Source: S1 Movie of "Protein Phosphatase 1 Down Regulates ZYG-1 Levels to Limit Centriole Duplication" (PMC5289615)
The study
The authors use mutants and RNAi in early C. elegans embryos to test what protein phosphatase 1 and its regulators do in centriole duplication, in relation to the kinase ZYG-1. Centrioles sit inside centrosomes, which organise the poles of the mitotic spindle, so the authors use spindle form in live embryos as a readout of centriole duplication.

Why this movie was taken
It is the wild-type reference for comparison with mutant embryos. A single embryo expresses GFP::tubulin (green, microtubules and soluble tubulin) and mCherry::histone (red, chromatin). There is one panel with both colours merged. Live imaging in the paper was done on a spinning disk confocal microscope; embryos in the matching figure were grown at 24°C, but the caption does not give the temperature for this movie. No clock or scale bar is printed, and the frame interval is not stated. The file has 28 frames.

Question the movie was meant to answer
In an unperturbed embryo, how are the mitotic spindles organised in the early divisions, and how many poles does each one have?

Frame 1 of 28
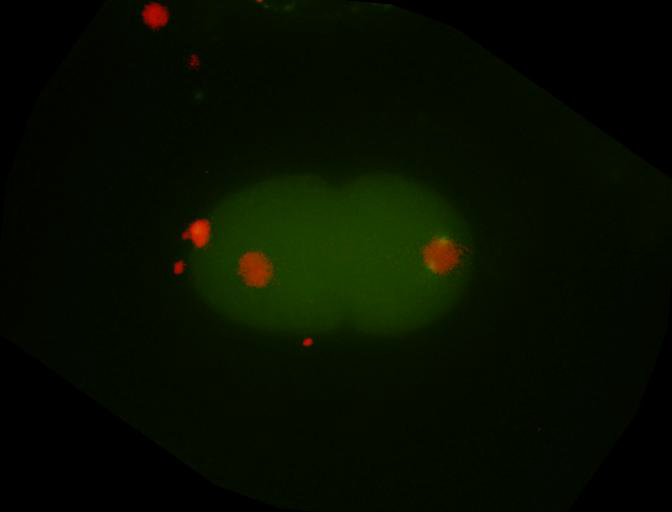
The embryo is a one-cell zygote before its first mitosis, with the maternal and paternal genomes still in separate pronuclei at opposite ends. The pronucleus at one end has two small tubulin foci on its surface, which identifies it as the sperm pronucleus and marks the posterior. The opposite, oocyte-derived pronucleus has none, and mCherry::histone bodies beside that end are probably polar bodies. The shallow, two-sided constriction at mid-embryo is most likely the pseudocleavage furrow, a transient actomyosin contraction that accompanies polarisation, rather than cytokinesis. Most GFP::tubulin is diffuse, so the cytoplasm holds a large soluble pool and no spindle has formed.

In C. elegans the oocyte loses its centrioles and the sperm delivers a pair. These separate, recruit maternal pericentriolar material and nucleate asters, while ZYG-1 drives assembly of one daughter beside each. The two foci fit two already separated centrosomes, though tubulin cannot show the centrioles or whether they have duplicated.

Because sperm supplies two centrioles, the first spindle can be bipolar even if duplication in the embryo fails; failure then gives monopolar spindles in the second division, whereas excess centrioles can give extra poles. This wild-type embryo sets the normal pole count for judging the PP1 perturbations.

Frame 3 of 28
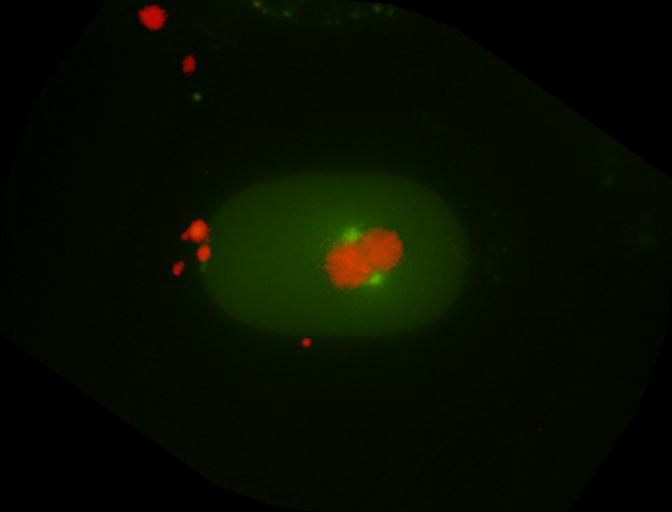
The maternal and paternal genomes have been brought together. The oocyte pronucleus travelled about a third of the embryo's length to meet the sperm pronucleus, which came about a fifth of the length off the posterior end, and the pair now lies just posterior of centre. The oocyte pronucleus's stretched outline midway is probably motion blur from rapid transport. From other work, dynein on its envelope pulls it along microtubules growing from the sperm centrosomes.

Those centrosomes are maturing: both tubulin foci are larger and brighter, probably because added pericentriolar material nucleates more microtubules. They sit on opposite sides of the groove between the pronuclei, linked to both genomes. There are still exactly two, so this embryo is set up for a bipolar first spindle, but their axis lies largely across the embryo and must rotate for division along the long axis.

The mid-embryo constriction has relaxed without dividing the cell, supporting its identification as pseudocleavage.

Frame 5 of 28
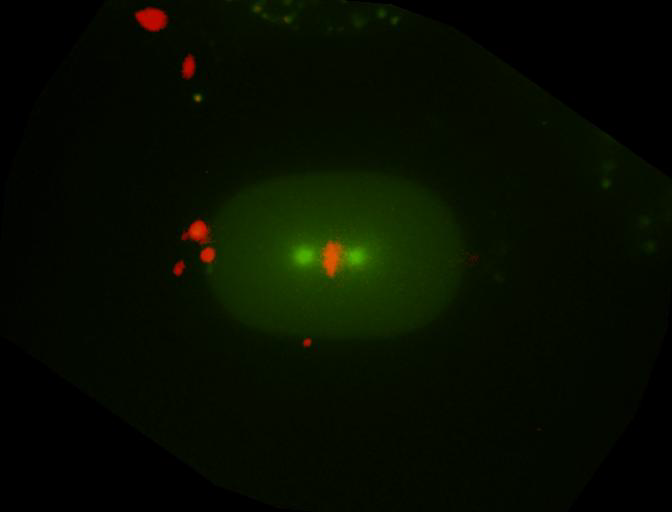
The zygote has built its first mitotic spindle, and it is bipolar: one chromosome plate lies between two tubulin-rich poles, at or close to metaphase. The paired pronuclei and their centrosomes first moved forward to the cell centre and swung the pole axis almost onto the long axis, while histone still filled a rounded nuclear volume. In other work, dynein pulling on astral microtubules drives this centration and rotation, so division will cut across the anterior-posterior axis.

The chromatin then collapsed into a narrow plate, so the nuclear envelopes have probably opened to microtubules and both parental genomes now share one spindle. Worm chromosomes are holocentric, attaching along their length, though the attachment fibres are not resolved here. Both poles have grown brighter, consistent with continued centrosome maturation. The plate is still central, with no clear posterior shift yet.

Two poles is the normal count, but sperm centrioles alone can supply them, so duplication remains untested until the next division.

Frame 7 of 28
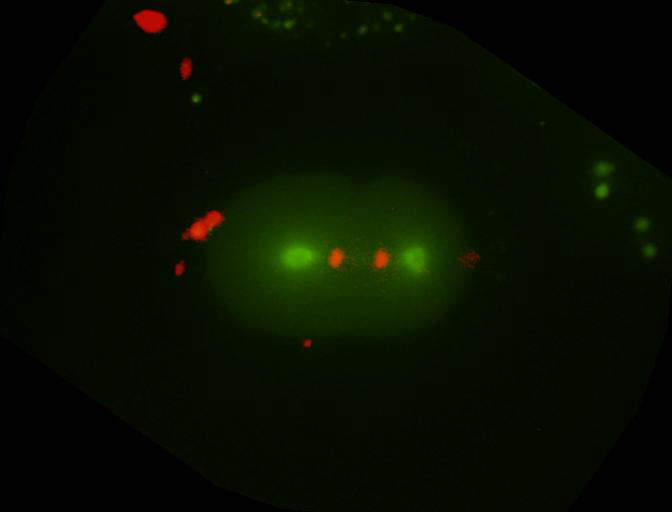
The zygote has entered anaphase: sister chromatids have separated and the bipolar spindle is carrying one set toward each end. The spindle first shifted posteriorly as the plate split into two bands. It then lengthened to more than twice its metaphase pole-to-pole length, with the posterior pole travelling much farther overall. In other work, separase cleaves cohesin, while cortical dynein, recruited by GPR-1/2 and LIN-5, pulls harder on posterior astral microtubules. The pole-to-chromosome distance did not shorten, so separation here comes mainly from spindle elongation.

Both centrosomes carry larger tubulin masses. The anterior one is drawn out along the spindle axis; the posterior one is weaker and rounder, with a slightly dimmer centre. It remains one pole and is not yet flattened.

A shallow cortical notch over the spindle midzone, behind mid-embryo, is probably the start of the cytokinetic furrow, predicting a larger anterior AB cell and a smaller posterior P1. Meanwhile a probable polar body slid round the anterior surface, perhaps carried by cortical flow. Each daughter should inherit one centrosome, making their next spindles the duplication test.

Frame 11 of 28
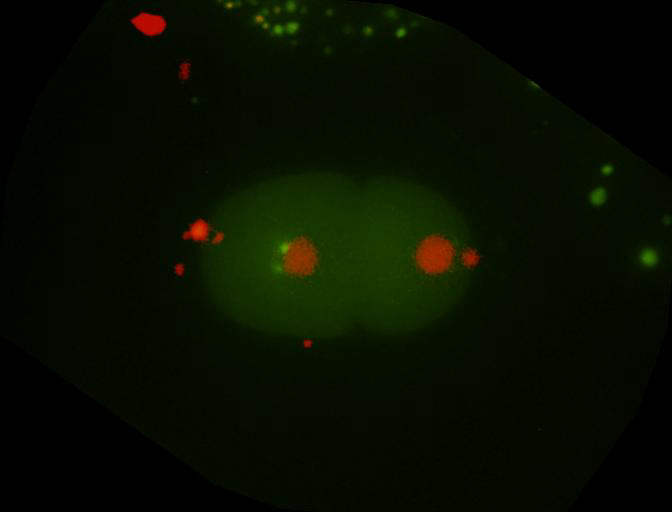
The embryo has completed its first mitosis and formed two daughter nuclei, and AB, the anterior cell, already carries two centrosomes. The posterior centrosome first flattened across the spindle axis, then both tubulin masses rapidly dispersed as chromatin expanded into round nuclei. In other work, PP2A dephosphorylates the pericentriolar scaffold while cortical pulling tears it apart (PMC5829501). A short tubulin bundle briefly remained between the nuclei, probably midzone microtubules gathered by the furrow. The notch is now two-sided and persistent, consistent with cytokinesis into a larger AB and smaller P1, though no membrane label shows closure.

Where AB inherited one pole, two foci then appeared on the outer side of its nucleus, moved apart and brightened. Probably a mother centriole and its new daughter have disengaged, each now organising microtubules: the first sign that duplication worked. P1 shows two much fainter foci on the posterior side of its nucleus, about twice as far apart as AB's when first seen. In other work, stronger cortical pulling makes P1's centrosomes separate earlier than AB's (PMC7859328). Fragments of the dispersed centrosome could mimic such a faint pair, so P1's count is provisional.

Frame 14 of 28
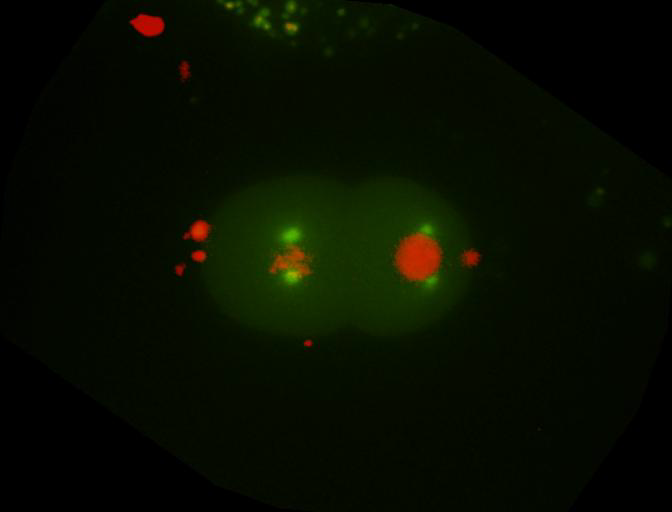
AB has entered mitosis ahead of P1, and both cells now clearly have two centrosomes. In AB, the tubulin foci moved to opposite sides of the nucleus and grew, then the smooth round chromatin abruptly became ragged clumps between them. This fits prometaphase: the nuclear envelope has probably opened, letting microtubules reach the condensed chromosomes, which have not yet formed a plate.

P1's faint pair brightened on the posterior side of its nucleus and moved to opposite sides, confirming its count, while the nucleus enlarged and moved toward the cell centre; its chromatin remains round. In other work, AB leads because it receives more PLK-1 and so accumulates more CDC-25 in its nucleus, while ATL-1/CHK-1 checkpoint signalling slows P1 (PMC7859328).

Four centrosomes from two sperm-derived poles argue that duplication succeeded in both lineages. Both axes now lie across the embryo; P1's normally rotates onto the long axis, but has not yet.

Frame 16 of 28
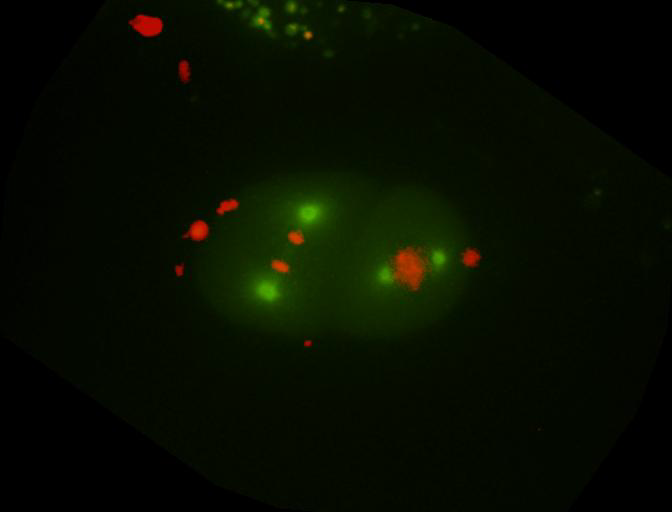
AB has built a bipolar spindle and entered anaphase, while P1 has rotated its centrosomes and begun mitosis behind it. AB's chromosomes first formed a tight plate between two poles. Sister chromatids then separated as the spindle lengthened nearly twofold, with little change in pole-to-chromosome distance, so spindle elongation again dominates.

AB's spindle also tilted by about 30°, one pole moving toward P1 and the other anteriorly, and the AB-P1 boundary now slants. A probable polar body slid around AB's surface in the same sense. It did much the same during the zygote's anaphase, when the spindle did not tilt, so it does not by itself show that the cell turned. In other work, counter-rotating cortical flows skew AB's spindle, with elongation against the eggshell as the rival explanation (PMC7394549). The skew places ABp and ABa and reveals the dorsal-ventral axis.

P1's centrosome pair turned nearly onto the long axis, already halfway while its chromatin was still round; ragged chromatin now suggests prometaphase. Dynein pulling from the anterior cortex probably drives this turn, helping partition germline determinants.

AB's two working poles strengthen the case for successful duplication.

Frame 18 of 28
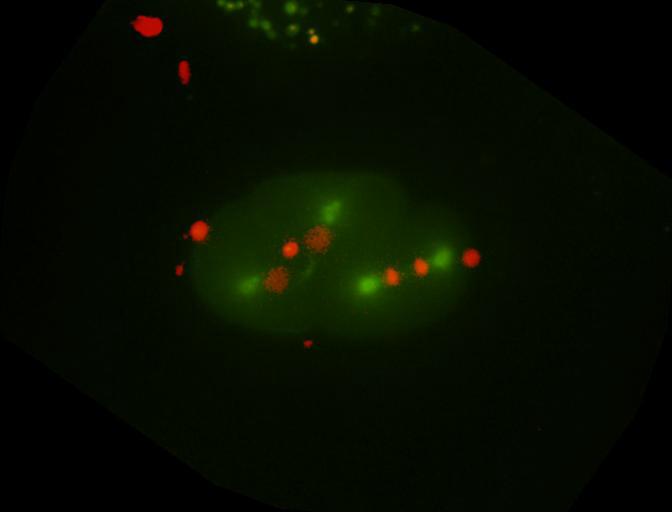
Both second-division spindles have now proved bipolar: AB is finishing mitosis as P1 separates its chromatids. P1's chromosomes first aligned in a tight plate, then split into two sets along the rotated axis. Its spindle lengthened by more than half with little change in pole-to-chromosome distance, so elongation dominates again. Each sperm-derived centrosome has thus yielded two working poles, as expected if duplication succeeded in both lineages.

AB's chromatin has decondensed into two round, dimmer nuclei, probably as envelopes re-formed. Its tubulin masses are fading and elongating, and the one nearer P1 looks two-lobed. This could be early centriole separation, but pericentriolar material tearing apart is equally plausible.

AB's furrow appears to ingress from one side: the probable polar body sank from a surface notch to between the nuclei, while a short midzone bundle lies on the opposite side. Its earlier shift may therefore partly reflect cortical flow toward the furrow, not only cell turning.

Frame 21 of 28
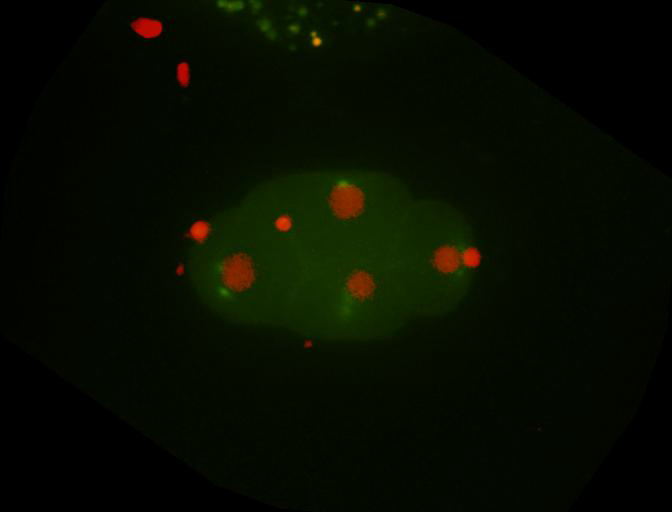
The embryo has reached four cells, all in interphase, and the centrosomes that passed through the second division are splitting. P1 finished mitosis after AB: its chromatid plates became round nuclei while AB's daughter nuclei enlarged further. P1's posterior centrosome flattened across the axis and broke into two lobes, while its anterior one stayed compact longer before fading. As in the zygote, stronger posterior cortical pulling probably explains this.

ABa, at the anterior, and P2, at the posterior, now each carry two small foci on the outer side of the nucleus. ABp's two-lobed mass also resolved into two well-separated foci, one on the outer side of its nucleus and one overlapping it; only the outer one is still visible, the other having probably left focus. Three cells thus suggest another successful round of duplication. EMS has only a fading mass, so its count remains open.

ABp moved outward on one flank while EMS moved anteriorly along the other and P2 rounded up, giving the diamond arrangement that reveals the dorsal-ventral axis. In other work, P2's contacts then signal to ABp through Notch and to EMS through Wnt.

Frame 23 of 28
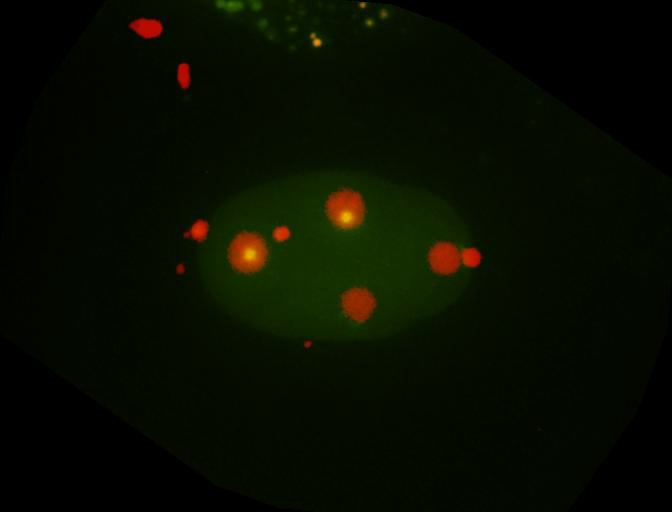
ABa and ABp are preparing for mitosis together, ahead of EMS and P2: their nuclei swell further and their tubulin foci brighten, consistent with centrosome maturation, while the chromatin stays round. In both cells the visible tubulin signal now lies over the nucleus as one compact focus, instead of on its outer side. ABa had two foci just before, and the second faded from view as the first crossed the nucleus; ABp had also shown a separated pair shortly after its birth. Their centrosomes have therefore probably moved to opposite faces, one above the other along the viewing axis. In other work, AB daughters divide roughly left-right, which fits this view. One visible focus is therefore not evidence of a monopolar spindle.

EMS's old tubulin mass has dispersed and P2's foci have faded, leaving no clear pairs; both nuclei are still growing.

The notches between cells have flattened into a smooth oval, probably as cortical tension relaxes after cytokinesis and the cells adhere more closely inside the eggshell.

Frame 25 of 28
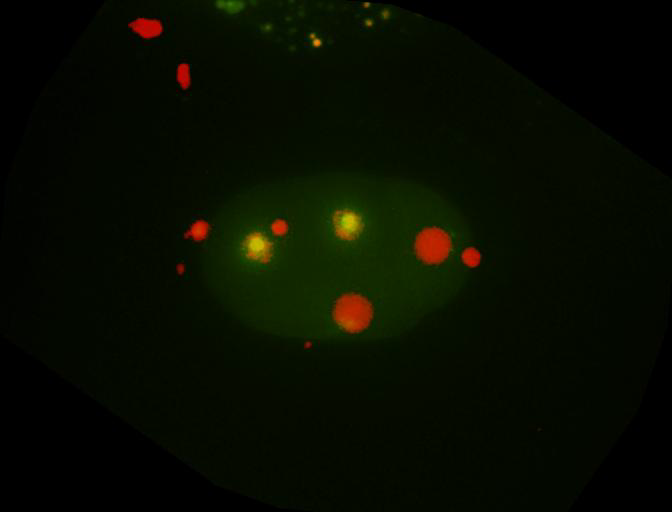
ABa and ABp have entered mitosis almost in step, and each has gathered its chromosomes around an enlarging tubulin mass, while EMS and P2 remain in interphase. Their round chromatin first broke into ragged clumps radiating around the tubulin focus, fitting prometaphase with opened nuclear envelopes, then drew into a smaller, compact cluster, probably at or near metaphase. The plates look round rather than bar-shaped, with tubulin over them, as expected for spindles seen end-on: the near pole covers the plate and the far pole is hidden. A monopolar spindle could look similar, so bipolarity here is inferred, supported by the pairs of foci seen earlier in both cells.

EMS and P2 nuclei keep growing, and P2's has moved anteriorly from the posterior end. Weak tubulin signal has reappeared at EMS's outer nuclear edge and behind P2's nucleus, probably centrosomes only beginning to mature, but neither pair can be counted. Their delay preserves the AB-before-P1 lineage timing.

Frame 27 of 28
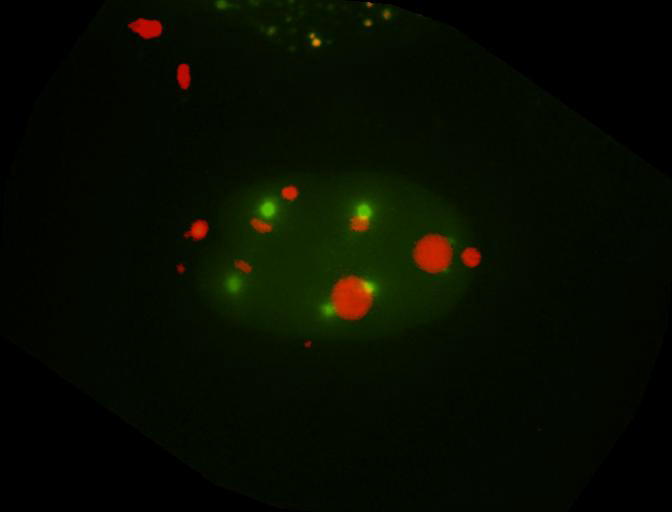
ABa has entered anaphase and proved bipolar: its near-end-on spindle swung into the image plane as sister chromatids separated, exposing the hidden pole. Two chromatin bars now lie between two tubulin-rich poles, confirming that the single focus over its metaphase chromosomes was not a monopole. The nearby probable polar body shifted outward during the swing, suggesting that cell or cortex moved too. In other work, chiral actomyosin flows skew the AB daughters' spindles and help establish left-right asymmetry (PMC7394549).

ABp's spindle is tilting as well, with one pole now beside compact chromatin. The second pole remains hidden, so anaphase is unresolved, and two poles are only predicted from its earlier pair of foci.

EMS now has two maturing centrosomes that moved to opposite sides of its still-round nucleus, along an axis closer to anterior-posterior; P2 signalling normally favours this orientation (PMC11030239). P2 shows two faint foci behind its nucleus, probably a less mature pair. Thus ABa, EMS and probably P2, together with ABp's earlier pair, support another successful round of duplication.

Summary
The sperm supplies the zygote's centrioles, and each centrosome must yield two for every later spindle. No clock is given, so times are frame numbers.

At frame 1 the sperm pronucleus carried two tubulin foci. By frame 3 the pronuclei had met, and by frame 5 the centrosomes had rotated and built a bipolar spindle. Posterior-biased elongation separated the chromatids at frame 7, producing a larger AB and smaller P1.

The centrosomes then dispersed and split: two foci lay beside AB's nucleus from frame 10, a much fainter and wider pair lay behind P1's, and both pairs were clear by frame 14. AB reached anaphase at frame 16 with P1 in prometaphase; P1 followed by frame 18.

ABp showed two foci by frame 20, and ABa and P2 had pairs among the four interphase nuclei of frame 21. ABa and ABp entered mitosis by frame 25, and ABa was in anaphase at frame 27 while EMS and P2 still had round nuclei. The cycle thus coupled repeated centrosome splitting and maturation to lineage-specific timing and spindle orientation.

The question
Every spindle whose poles can be counted is bipolar. The zygote has two poles (frames 5 and 7), AB has two (frame 16), P1 has two (frames 16 and 18), and ABa has two (frame 27). No spindle showed one pole in anaphase or more than two.

The first two divisions are answered clearly. The third is answered partly: ABp had two foci at frame 20 but its second pole stays hidden at frame 27, EMS has two centrosomes but no spindle yet, and P2 has two faint foci. The second division is the critical test, because sperm centrioles alone can make the first spindle bipolar. In the paper's *zyg-1* mutant movie each two-cell nucleus keeps a single focus and forms a monopolar spindle, the outcome this embryo avoids. Centriole duplication itself is inferred, since tubulin does not resolve centrioles.

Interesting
1. The posterior centrosome flattened before dispersing in the zygote (frame 8), and again in P1 (frames 19-20), where it broke into two lobes lying about where P2's two foci then sat. In the zygote, other work ties this shape to stronger posterior pulling, and GPR-1/2 depletion reduces the expansion (PMC5829501); P1 may reuse the mechanism. Confidence is moderate. GPR-1/2 depletion, followed into P1, should make the two poles disperse alike; a centriole marker would separate matrix tearing from centriole separation. Some GFP::SPD-5 tags block flattening themselves (PMC13643532), so the label must be chosen with care.

2. AB's and ABa's spindles swung during anaphase while a nearby probable polar body shifted. The same body also slid in the zygote's anaphase, when the spindle did not tilt, so its movement alone does not explain the swing. Published flows offer a reason: the halves of the dividing cell counter-rotate in AB and its daughters, but flow the same way in the zygote (PMC7394549). Elongation against the eggshell, furrow ingression or whole-cell turning remain possible. Confidence is good for spindle tilting, low for its cause. Labelled myosin, cortical tracking and z-stacks would distinguish them.

3. The mitotic delay of P1 recurs, apparently more strongly, in its daughters: P1 was in prometaphase during AB's anaphase, but EMS and P2 still had round nuclei during ABa's. Some of this is simply later birth. Yet ABa and ABp had ragged mitotic chromatin eight frames after AB's anaphase frame, while EMS was still round nine frames after P1's, so its own cycle is probably longer if frames are evenly spaced. Centrosomes also matured late, P2's most. PLK-1 and cyclin B, both reported to favour AB over P1 (PMC7859328), with cyclin B3 also higher in EMS than P2 (PMC7255879), could link the delays. Confidence is high for order, low for mechanism. Timed imaging of PLK-1 and centrosome markers in *par* mutants would test it.

